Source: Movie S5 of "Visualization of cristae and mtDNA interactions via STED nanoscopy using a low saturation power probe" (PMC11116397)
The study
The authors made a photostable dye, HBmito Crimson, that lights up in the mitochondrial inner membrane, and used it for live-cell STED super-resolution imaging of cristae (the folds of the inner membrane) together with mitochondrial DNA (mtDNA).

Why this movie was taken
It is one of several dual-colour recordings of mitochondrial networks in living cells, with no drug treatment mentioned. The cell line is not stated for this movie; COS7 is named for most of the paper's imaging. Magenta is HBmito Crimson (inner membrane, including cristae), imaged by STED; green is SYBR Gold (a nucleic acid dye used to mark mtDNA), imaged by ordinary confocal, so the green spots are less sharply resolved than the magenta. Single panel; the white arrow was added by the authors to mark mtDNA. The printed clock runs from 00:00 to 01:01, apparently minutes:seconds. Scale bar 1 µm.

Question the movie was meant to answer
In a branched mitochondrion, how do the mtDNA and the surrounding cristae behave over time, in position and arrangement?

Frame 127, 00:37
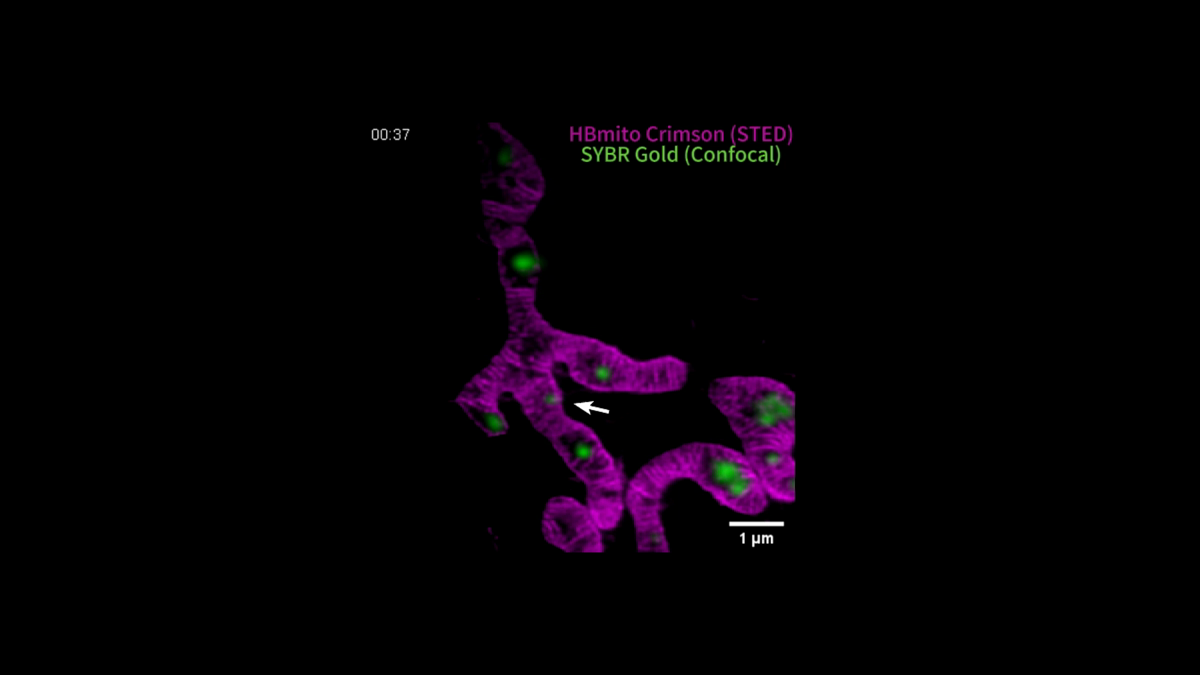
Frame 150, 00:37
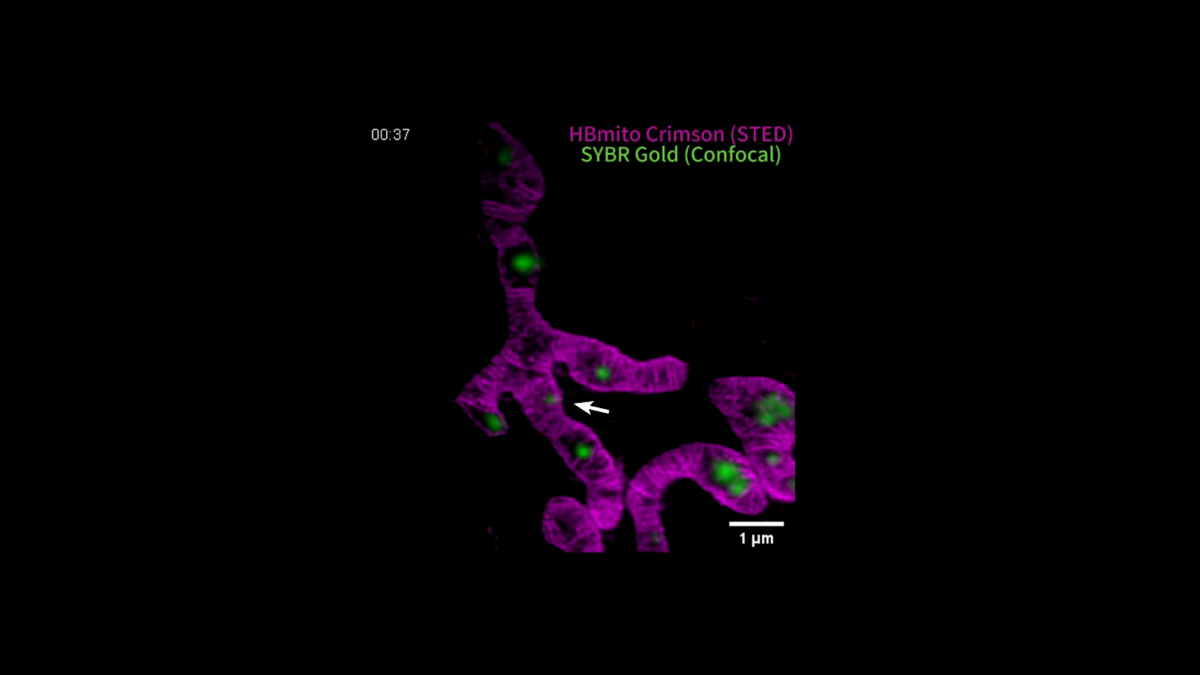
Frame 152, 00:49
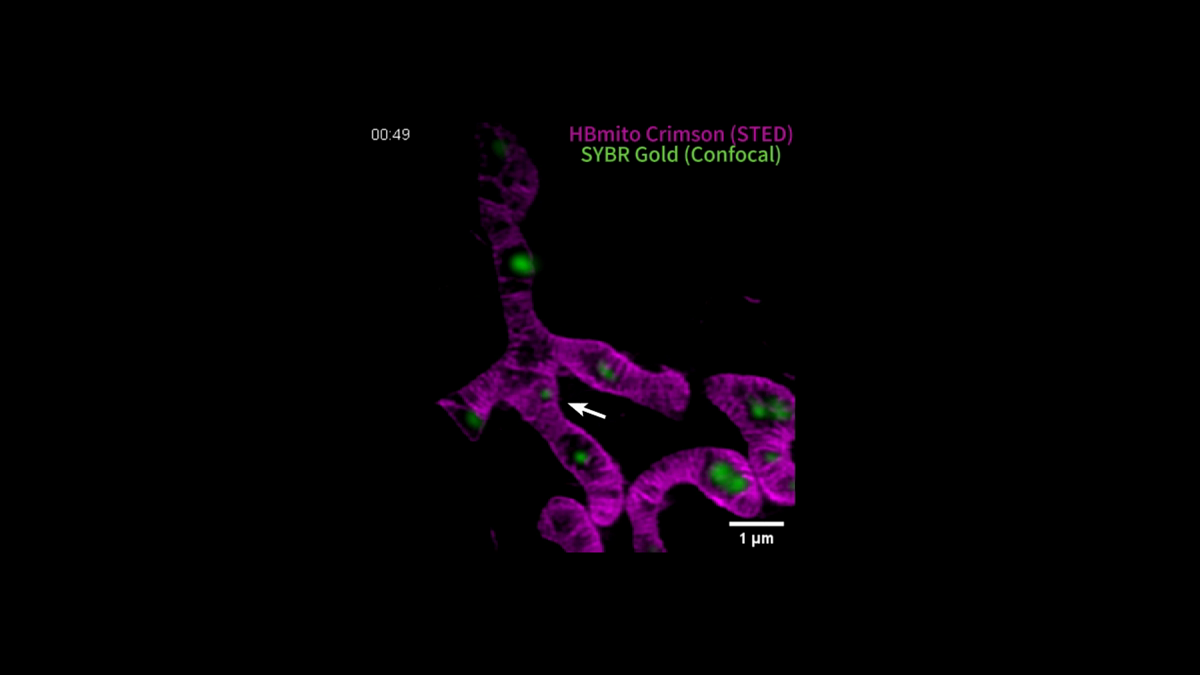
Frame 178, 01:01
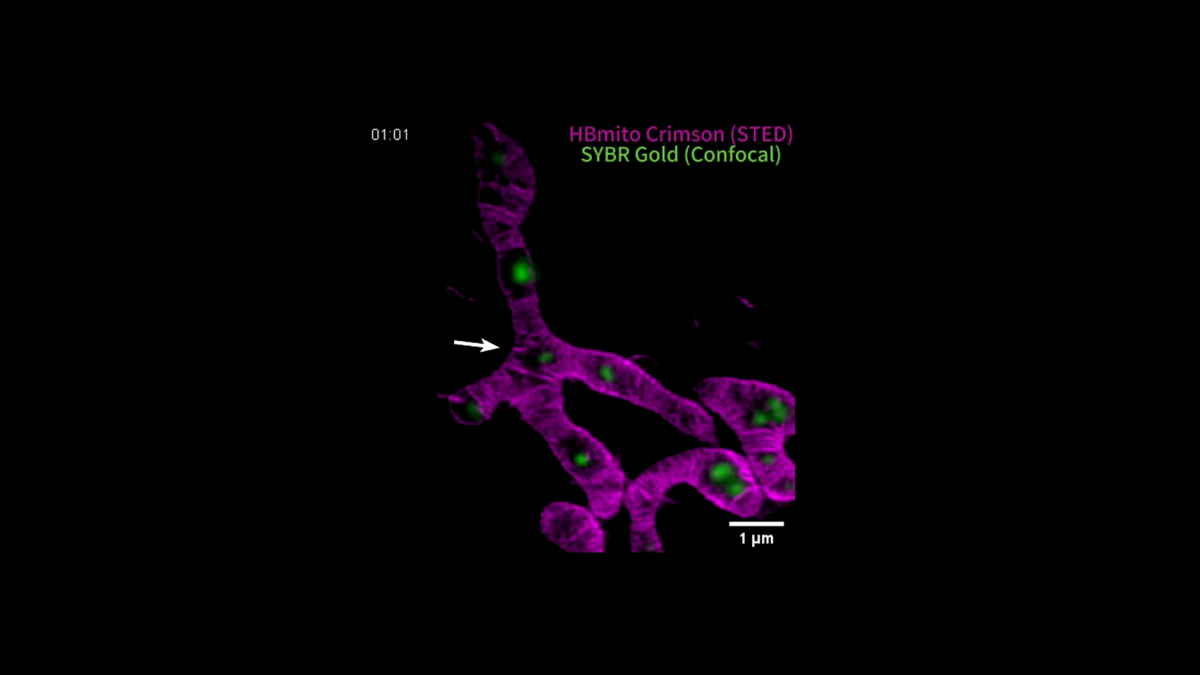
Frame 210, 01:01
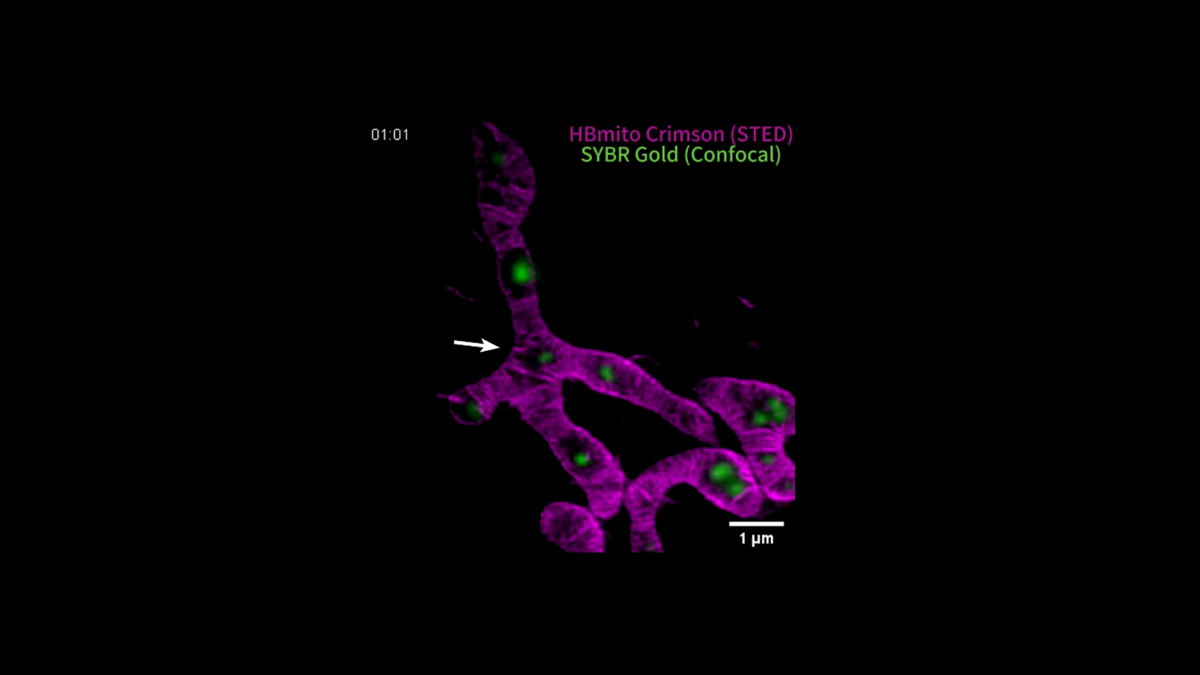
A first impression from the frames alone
One nucleoid crosses into a branch-point pocket that was already open and empty. Frames: the branch point shows a membrane-poor pocket without SYBR Gold signal at 00:37 and 00:49. At 01:01 a nucleoid lies in that pocket, and none remains at the arrowed site in the lower arm. The next nucleoid and the free-arm nucleoid hardly move, so tube drift does not explain the step. Known: nucleoids are usually reported as confined between crista stacks, and branch points often hold a nucleoid-bearing matrix void. Inference: the void formed first and captured the DNA, so crista rearrangement at a junction may route mtDNA between branches.

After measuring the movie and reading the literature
MtDNA spot moves into an empty branch-point gap
In one event at one branch point, a spot of mitochondrial DNA jumps about 0.7 µm into a membrane-poor gap that had looked DNA-free in the two preceding images; the authors themselves report the move and explain it as DNA filling a gap left by the membrane folds.

Two things come first. The causal claim, that a gap captures DNA, cannot be tested in this file. And the event is the one the authors chose to show.

Mitochondrial DNA sits in compact nucleoids, usually in matrix gaps between stacks of cristae. The first reader saw one nucleoid enter a branch-point gap that was already open and empty. This is 1 event at 1 branch point, in six images about 12 s apart.

The pixels agree. The arrowed nucleoid shifts by at most 0.25 µm per interval until 00:49, then by 0.68 µm into the branch point, while four neighbours move 0.04 to 0.19 µm. Its green signal is similar before and after (8731, 9538), and the old site empties. It is most simply the same nucleoid, but there is no z-stack. The gap was a shallow dip from the start (0.54 of its surroundings), then fell to 0.25 and 0.24 at 00:37 and 00:49 with no detectable green. It had thus deepened in two images before the DNA was seen there. A membrane-rich band lay in the path, and the crossing was not recorded.

Several measurements weaken the causal reading. Of about nine DNA-free, membrane-poor sites in the movie, one was entered; the rest stayed empty or closed. Most had no nucleoid close by, so this is no fair chance test. The upper segment loses membrane signal, every nucleoid fades and one tip becomes a bare envelope, so light stress may contribute; the lower arms stayed intact to 00:49, so it is not simple dimming. The left-tip nucleoid was not still earlier: it moved 0.71 µm with its tip. In 0 of 4 other movies did I see an empty branch-point pocket filled later; in S3, S4 and S6 nucleoids were already at the site, and S9 is uninformative.

The source paper holds the main finding. The Movie S5 legend states the move, Fig. 4e shows it, and the text says branch points lacking mtDNA keep void matrixes and that mtDNA 'will actively move to the junction' to use the space. Figs 4b and 3d support the pattern, and a commentary repeats the branch-point void. What is left is the time order in one case: the empty gap deepened before entry, whereas the paper says voids without mtDNA gradually disappear.

Verdict: observation confirmed; gap-before-entry seen once; capture and routing untested; in the source paper.

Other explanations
1. Void captures or routes DNA (first reader), about 8%. For: order and a sharp step. Against: of about 9 DNA-free low-membrane sites in this movie (crotch notch outside the mitochondrion excluded; one or two others may be edges), 1 was entered. By interval it is 1 of the 23 listed void-to-next-image comparisons, which include three for the notch. Two further matches in that list are not entries: (526,376) matched the junction pocket by distance only, and (457,398) matched a tip pocket that already held DNA. Most of these sites had no nucleoid close by, so this is not a fair chance test; it only shows that empty voids commonly persist. A void beside the upper nucleoid (frame 152) did not take that nucleoid in as a clear step. No perturbation.
2. Light damage or crista loss opened the pocket, contributor about 35% (overlaps with the best explanation). For: low-membrane fraction of the top segment 0.12, 0.10, 0.19, 0.27, 0.38 over frames 62-152, all spots' green falls, one tip becomes a bare envelope, hair-like tubules appear. Against: the lower arms stay near 0.02-0.035 to frame 152, so not uniform dimming. Top segment falls to 0.24 at frame 178. The arms' 0.232 at frame 178 is a mask leak and is not used.
3. A different nucleoid came into focus while the first left, about 12%. For: no z-stack. Against: matched brightness, coincident timing, neighbours in focus.
4. Tube drift or branch point sliding as the full cause, under 5%. Against: neighbour tracks.
5. Pocket held DNA below the display floor, about 10%. SYBR Gold fades and the background is clipped, so weak DNA cannot be excluded.

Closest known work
Nearest: PMC11116397 (source, opened): same event and same void-filling idea. What is left is only the time order and its size, in one case.
PMC11385563 (commentary, opened): matrix void at branch points, occupied in about two thirds; cristae as barriers setting nucleoid position; no void-first timing.
PMC6712041 (opened at passages): nucleoids occupy voids between crista groups; live STED with nucleoid movement; passages read do not treat branch points.
PMC7478960 (opened at passages): KIF5B-driven tubulation carries nucleoids; a nucleoid pauses where a tubule narrows; a different process.
PMC11608329, PMC8610998, PMC9907107, PMC13627768: search abstracts only, not opened.

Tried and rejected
Drift (neighbour tracks). Repeated frames (6 real images). Display saturation. Uniform bleaching as sole cause (lower arms stable to frame 152, a check, though the top segment thins). Void capture as a rule: 1 of about 9 DNA-free sites entered, which does not support it but is not a fair chance test. Repeat in S3, S4, S6, S9: none. Positive control for the void finder: it finds DNA-bearing pockets, 5 to 9 per image. The frame-178 arm void fraction was discarded as a mask error.

